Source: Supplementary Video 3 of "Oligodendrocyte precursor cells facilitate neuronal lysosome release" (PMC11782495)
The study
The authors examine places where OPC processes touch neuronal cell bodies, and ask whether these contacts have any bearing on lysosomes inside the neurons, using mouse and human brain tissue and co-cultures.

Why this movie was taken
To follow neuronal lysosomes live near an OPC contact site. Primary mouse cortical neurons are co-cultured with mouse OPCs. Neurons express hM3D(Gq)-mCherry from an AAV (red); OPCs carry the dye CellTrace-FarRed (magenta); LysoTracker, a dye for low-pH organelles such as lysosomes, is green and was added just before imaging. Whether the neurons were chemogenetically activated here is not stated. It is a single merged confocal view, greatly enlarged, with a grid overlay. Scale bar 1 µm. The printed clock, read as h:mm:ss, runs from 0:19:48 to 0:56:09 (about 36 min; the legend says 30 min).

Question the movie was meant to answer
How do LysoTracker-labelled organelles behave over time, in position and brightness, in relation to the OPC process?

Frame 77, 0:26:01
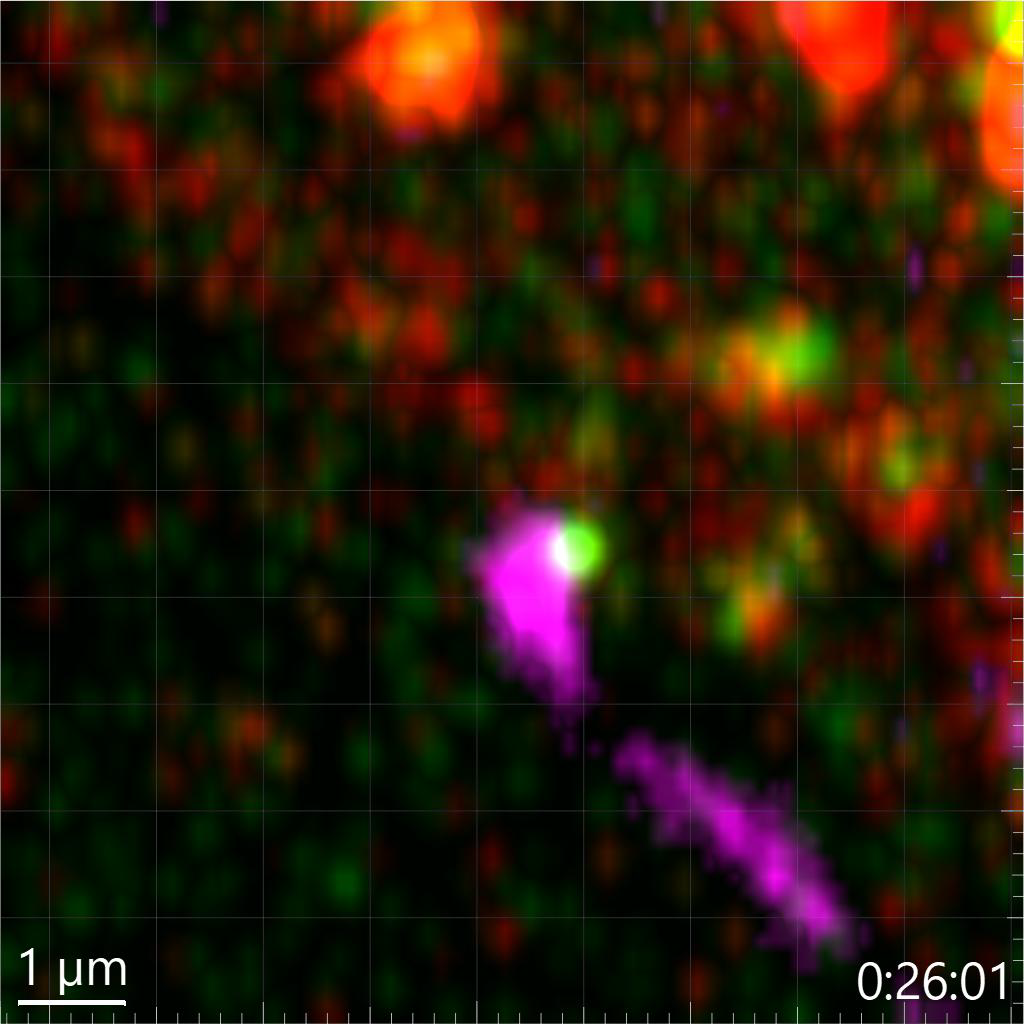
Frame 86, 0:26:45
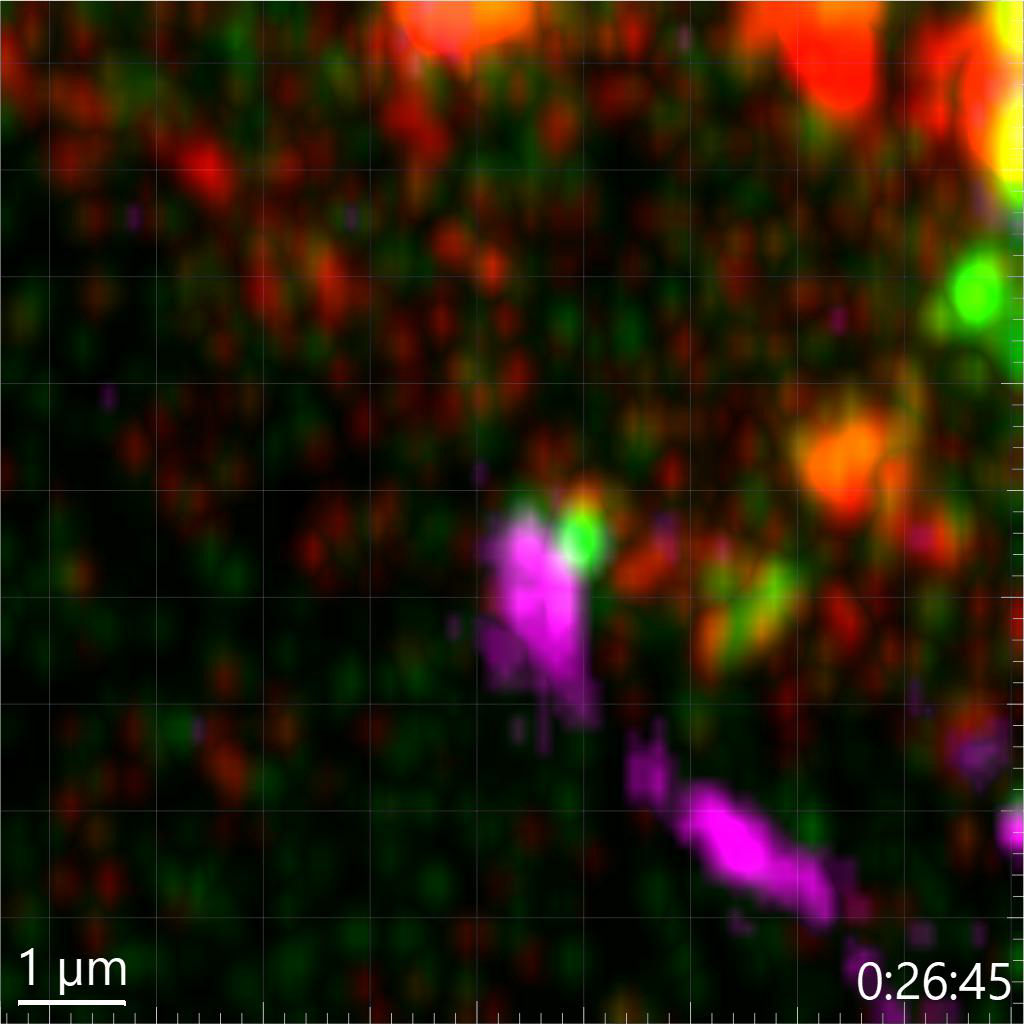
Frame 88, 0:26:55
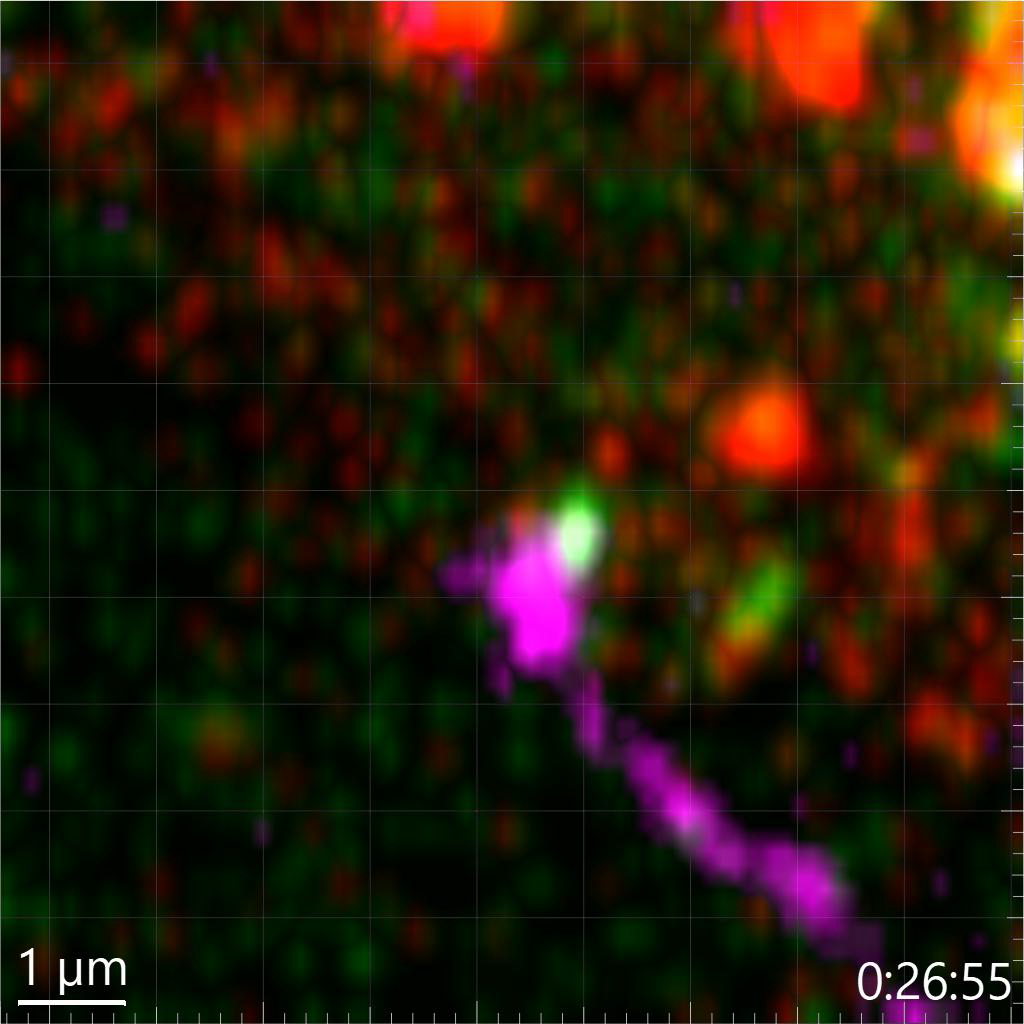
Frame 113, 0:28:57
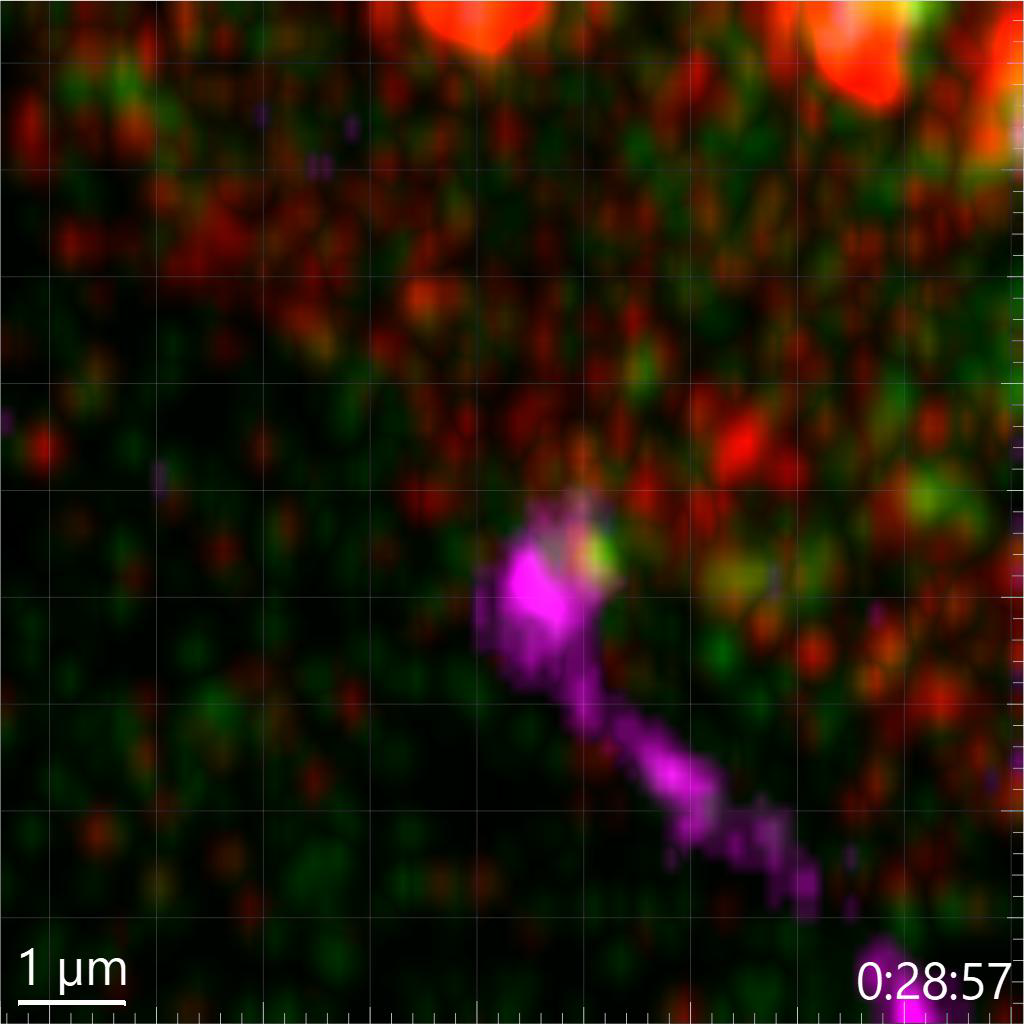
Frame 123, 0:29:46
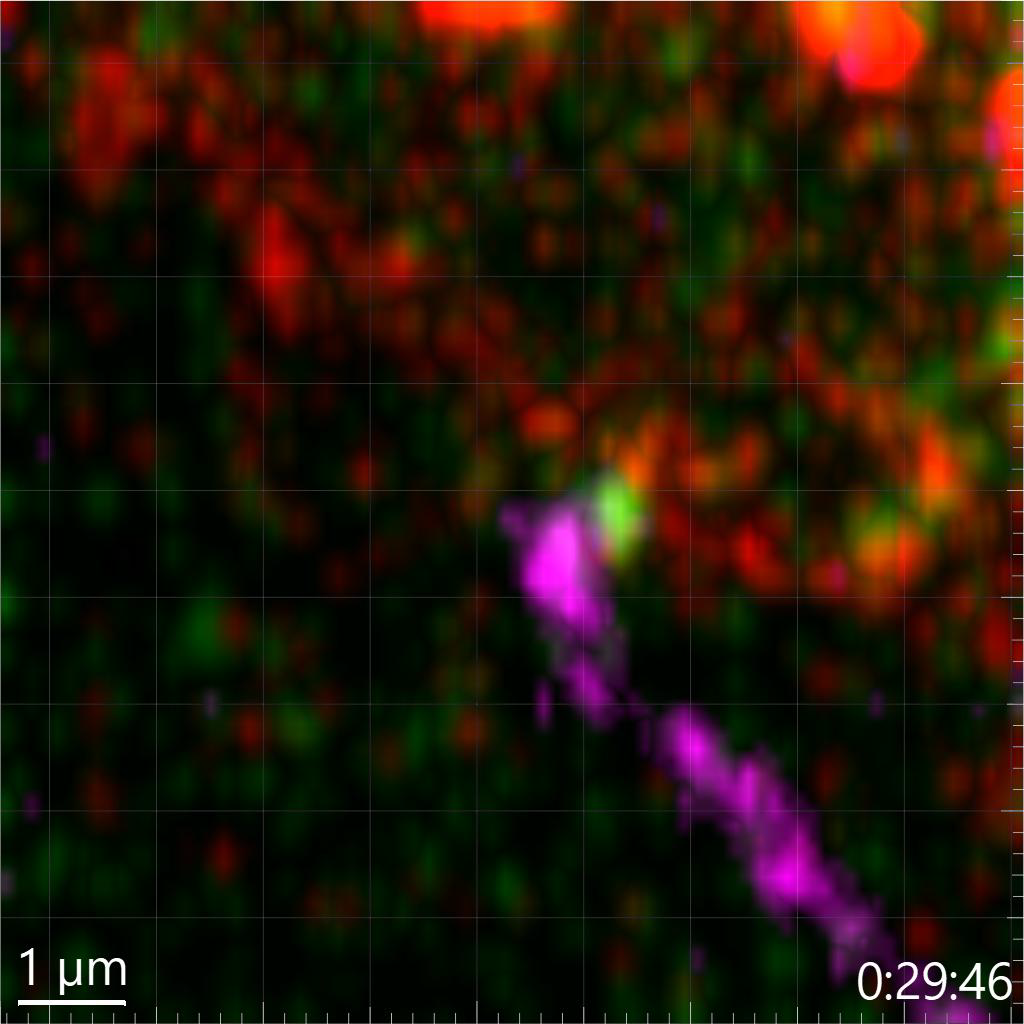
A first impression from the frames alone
The OPC tip may wrap or indent around the docked organelle: near-complete overlap alternates with a notched, two-lobed tip. Seen: LysoTracker falls almost wholly within CellTrace at 0:26:15, 0:27:09 and 0:30:01, but is distinct at 0:26:45, 0:28:38 and 0:29:32. At 0:28:38 the swelling looks notched, with a small CellTrace lobe on one side of the organelle and the main swelling on the other, plus fainter LysoTracker on the opposite flank. Inference: a neuronal bulge carrying the organelle could press into a cup-shaped OPC tip, or the tip could partly enfold it. Overlap in z is the simple alternative. Engulfment or transfer is not shown, because the signals separate again.

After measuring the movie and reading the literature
Lysosome beside glial tip, wrapping not shown
In one recorded contact, an acidic organelle lies beside or partly over the tip of a glial process for about four minutes; most of the changing overlap follows its changing position, and a notch around it is seen in only one of 26 separate images.

Two limits come first. My two-lobe counter failed its control: it did not find organelle-sized holes that I cut into undocked tips, so its counts cannot show that a notch is absent. And no other opened movie shows LysoTracker beside an OPC tip at this scale, so everything here is one contact.

An acidic organelle rests against the swollen tip of an OPC process from about 0:26 for roughly four minutes. Frames 80-126 contain 26 distinct images. The overlap changes widely, from 0.94 at frame 80 to 0.04 at 120 and back to 0.83 at 125/126. It is not an alternation between two states: after detrending, one image does not predict the next. It follows position. The average tip from before docking, which the organelle cannot have shaped, predicts 60-77% of the variance in overlap, depending on threshold, when simply shifted by the measured offset and scaled in brightness. The tip centre enters both quantities, so this is not fully independent.

The notch is seen in 1 of 26 images, frame 109: two CellTrace lobes flank the organelle and CellTrace is low at it. The images on either side do not repeat it. But frame 109 is not explained by position: it overlaps far less than predicted (residual -0.43). Whether noise, movement between scans or a true dent made it is untested.

A cup should lower CellTrace where the organelle lies. In frames 80-107 (n=16) it does not: 0.66 of the tip core, like pre-docking tips (0.61), and above even a simulated quarter-depth void (0.49, p=0.003). Tips after undocking give 0.41, so the baseline matters. In frames 109-126 (n=10) the value also equals the no-void value (0.31), but a half-depth void is not excluded (p=0.11). A shallow late dent thus remains possible.

Fainter LysoTracker inside the tip is higher while docked (30 against 14 and 17), yet flank values do not exceed those around control spots. Whether it is halo or a second organelle is undecided.

The source paper shows this event in Fig. 2F with side views and reads it as recruitment and possible exocytosis, without mention of wrapping in the passages I read. Its 1 um z step cannot resolve a half-micron cup. Supplementary Fig. 7 is a different assay. Serial EM elsewhere shows OPC processes surrounding axon buds, so enfolding is plausible, but it is not shown here.

My reading: close contact with position- and blur-driven overlap. Wrapping is unsupported, though a shallow late dent is not excluded.

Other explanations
1) Shallow or brief cup of the OPC tip around a neuronal bulge. For: 1/26 image (109), an outlier from the static model; partial voids not excluded late in docking. Against: not seen in the neighbouring images, and no CellTrace deficit in frames 80-107, when overlap was greatest. About 0.10. 2) Organelle above or below the tip: likely contributes to overlap and cannot be separated at a 1 um z step; counted within the best explanation. 3) Organelle enters the OPC or is transferred. For: CellTrace at the organelle exceeds globally shuffled offsets (130 vs 119, p=0.003) and early values exceed post tips. Against: no excess over offsets from neighbouring images (p=0.95) or over pre-docking tips; the organelle separates again. About 0.03. 4) LysoTracker bleed into CellTrace. Saturated spots away from the tip mostly read about 1-9 in blue before docking, with exceptions of 90 (frame 71) and 32 (frame 62). About 0.01. 5) A second acidic organelle on the OPC side. For: extra peaks in 14/26 docked images, 6/38 before, 9/37 after, and in-tip green 30 docked vs 14 and 17. Against: flank maxima (90) are not above the sides of 103 control spots (106), and do not persist (lag-1 0.08); those controls mostly lie in the neuron, a brighter background, so this is not decisive. About 0.04.

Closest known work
Nearest, opened: PMC11782495 (source) shows this same event as recruitment and possible exocytosis, with overlap visible in Fig. 2F; it does not describe or measure tip shape. Left as new: only the single notched image at frame 109, which is not established as biology. PMC9889886 (opened passages): serial EM of OPC processes surrounding and ingesting axon buds and branches, including a bouton at an OPC tip; differs in target (axons, not a soma bulge with a lysosome) and has ultrastructural proof. PMC13211787 (opened passages): restates contact-dependent neuronal lysosome exocytosis; no wrapping in passages read. PMC11773302 (opened passages): OPC processes surround dopaminergic somata; no lysosome or indentation in passages read. Not opened: PMC9534756, OPC engulfment of synapses; PMC5895750, review of invaginating structures at synapses, including into glial processes.

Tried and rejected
Two-state alternation: no persistence. Two-lobe counts as evidence against a cup: withdrawn, the detector failed its simulated-void control. Solidity: no difference, no positive control, so given no weight. CellTrace void at the organelle: excluded down to 25% depth in frames 80-107 against pre-docking tips, but only at 75% or more in frames 109-126. CellTrace excess suggesting entry: present under global shuffling, gone under local pairing. Opposite-flank second organelle: raised in-tip counts and in-tip green, but not above control-spot flanks; undecided rather than excluded. Bleed-through: not supported.

